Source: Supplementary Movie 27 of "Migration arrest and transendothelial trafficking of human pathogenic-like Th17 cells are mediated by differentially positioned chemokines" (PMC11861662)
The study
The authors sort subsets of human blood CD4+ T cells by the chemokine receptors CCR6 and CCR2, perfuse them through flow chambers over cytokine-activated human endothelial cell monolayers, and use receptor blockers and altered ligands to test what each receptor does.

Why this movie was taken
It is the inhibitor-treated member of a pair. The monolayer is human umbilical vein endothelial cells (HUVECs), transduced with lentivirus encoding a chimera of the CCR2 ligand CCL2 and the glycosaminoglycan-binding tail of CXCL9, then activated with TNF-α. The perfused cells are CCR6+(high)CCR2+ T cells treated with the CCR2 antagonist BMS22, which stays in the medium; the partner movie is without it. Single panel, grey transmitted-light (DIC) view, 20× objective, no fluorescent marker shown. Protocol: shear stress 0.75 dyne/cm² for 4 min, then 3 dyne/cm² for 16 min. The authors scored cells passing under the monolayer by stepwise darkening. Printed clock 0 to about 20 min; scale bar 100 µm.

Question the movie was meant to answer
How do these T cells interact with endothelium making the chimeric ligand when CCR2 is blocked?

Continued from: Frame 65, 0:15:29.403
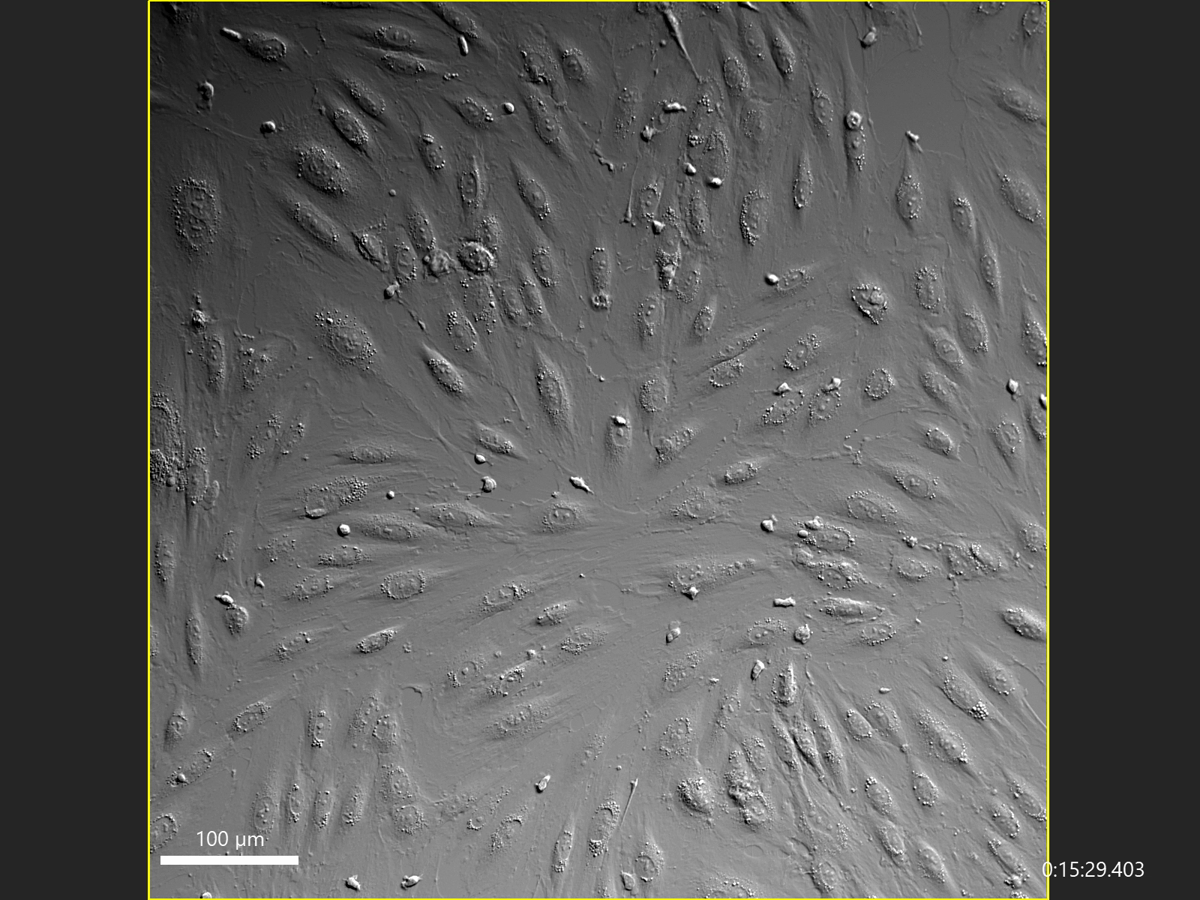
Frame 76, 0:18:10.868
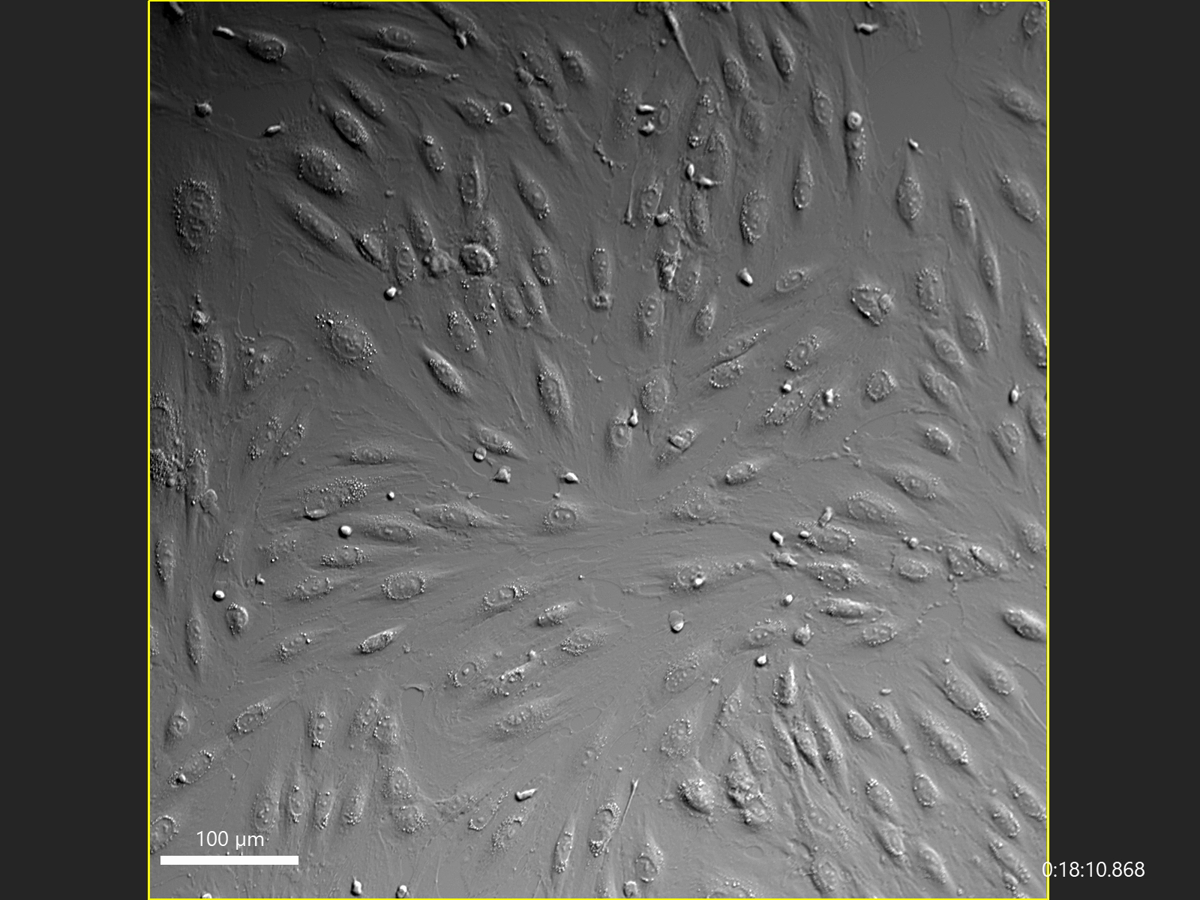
The T cells keep crawling on the endothelium, several pull in from elongated to compact shapes without detaching, and two more start to cross. The rod right of centre first becomes triangular, then by 17:41 is a small, bright, nearly stationary ball, and its lower neighbour rounds up too. Actomyosin contraction with partial loss of integrin contact probably drives this. Motility starts as well as stops: a round cell at an upper-right HUVEC's tip sets off after about 16:28 and covers about 16 µm by 18:10, roughly 9 µm/min.

Below the HUVEC left of centre, a bright cell splits from about 17:41 into a bright half outside and a grey half inside a curved edge, the look of a cell halfway under a border. The round cell toward the top shows a similar grey crescent by 18:10, in slightly softer focus. The cell that crossed near the centre moves along inside that HUVEC's outline toward its nucleus, and the one at upper right comes out on the far side of the granular HUVEC, so crossed cells go on migrating.

The candidate under the long granular HUVEC brightens and spreads again before shrinking to a bright spot, so it is probably still on top. Crossing continues at a low rate under BMS22.

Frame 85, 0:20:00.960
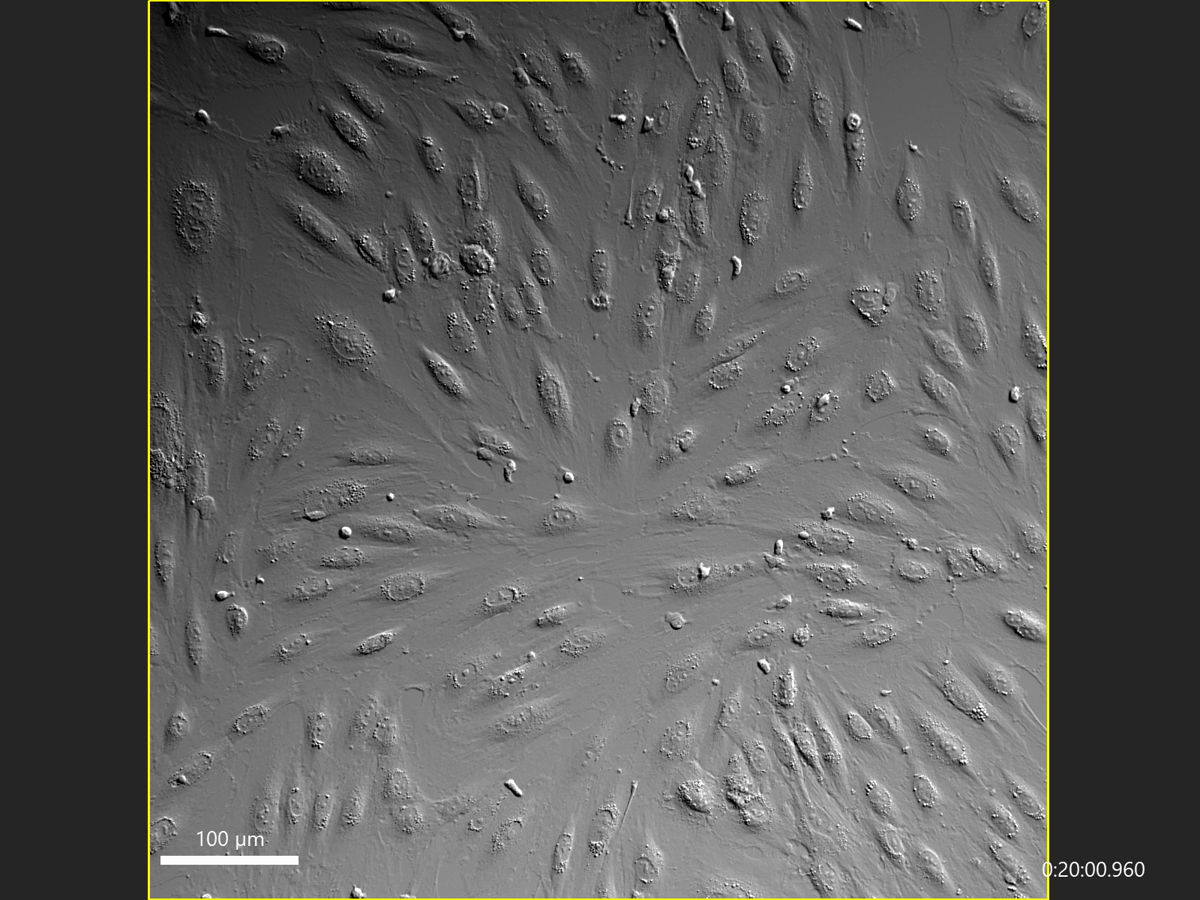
Two more T cells finish crossing, while others keep crawling on the endothelium to the end. Left of the paired T cells near the top, the bright round cell's grey part spreads until little bright rim is left by about 19:40. The cell below a HUVEC left of centre darkens fully by about 19:24. Both stay flat and grey in the last, sharply focused frames while neighbours stay bright, so defocus is unlikely and they have probably gone beneath the sheet. A third, below centre, has a grey lobe beside a shrinking bright cap and looks caught part-way. One beside a central nucleus narrows and progressively dims and remains unresolved when the movie stops.

Motility continues: the upper pair separates, one cell moving about 20 µm (roughly 10 µm/min), while a compact cell stretches into a bent rod. The candidate under the long granular HUVEC is bright, so it has not crossed.

Under BMS22, arrest, shear resistance and crawling therefore persist, and about eight cells in all, roughly a fifth of those bound after the shear step, have gone under. Crossing is possible with CCR2 blocked, probably through CCR6 or other signals, but most cells never manage it. That fits CCR2 acting mainly on crossing, which needs the untreated partner to test.

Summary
TNF-α-activated endothelium captures flowing T cells. In general, chemokine signals then activate integrins for arrest, and the cells crawl to a junction and cross. This movie shows capture, arrest and crawling with CCR2 blocked, and crossing by a minority. T cells passed without holding until about 0:29, and roughly two dozen were bound by 1:27. By 3:51 several had polarised and crawled at about 7-10 µm/min. Between 3:51 and 4:05, as shear rose fourfold, about a dozen round cells left while most polarised or flattened cells stayed, probably because integrin bonds had strengthened. Capture continued afterwards, including one apparent roll slowing into arrest by 6:17. From then on most bound cells held at 3 dyne/cm², repeatedly extending, contracting and crawling at about 6-10 µm/min in differing directions. About eight cells went under by stepwise darkening: one from 3:36 to about 8:56, four more by about 10:50, one from 12:48 to 14:45, and two from about 17:41 to 19:40. In each, a bright cap shrank as a grey lobe grew. The HUVEC sheet stayed essentially closed.

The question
With CCR2 blocked, T cells still arrest on endothelium making the chimeric ligand (1:27), polarise and crawl (3:51), resist higher shear (4:05 onward) and remain motile to 20:01. If BMS22 blocks fully, CCR2 is not essential for these steps; CCR6 or another receptor probably suffices. Crossing is reduced to a minority but not abolished: about 8 of roughly 36 cells bound after the shear step. Scored the same way, the untreated partner (Supplementary Movie 26) shows at least 11 of about 30 cells going under, with the same bright-cap-to-grey sequence. The difference points to a CCR2 contribution at crossing rather than arrest, but it is modest and comes from one field each. It cannot by itself prove inhibition or that the tethered ligand drives crossing; that needs replicate counts and endothelium without the chimera.

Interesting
First, darkening was sometimes permanent and sometimes not. At least six cells stayed grey and several moved on within HUVEC outlines, one overlapping a nucleus and reappearing beyond it, whereas another greyed at about 12:48 and was bright again by 13:46. I am fairly sure of both patterns; the reversals could be abortive insertions or spreading on top. Confocal imaging of labelled T-cell membrane and VE-cadherin would distinguish them.

Second, the shear step removed mainly round cells. Polarisation may mark strengthened adhesion, although flatter cells also feel less drag. The selectivity is fairly clear; the cause is not. Scoring shape before the step alongside reporters of activated LFA-1 and VLA-4, with integrin blockers, would test this.

Third, most cells crawled for over ten minutes without crossing, while a few crossed within one to two and a half minutes of their first grey lobe. The slow step may be finding or opening a junction rather than passing through it, and CCR2 may act there. I am confident of the timing, not of the cause. Tracking cells over mapped ligand and junctions, with CCR2 and CCR6 blocked separately and together, would separate these.

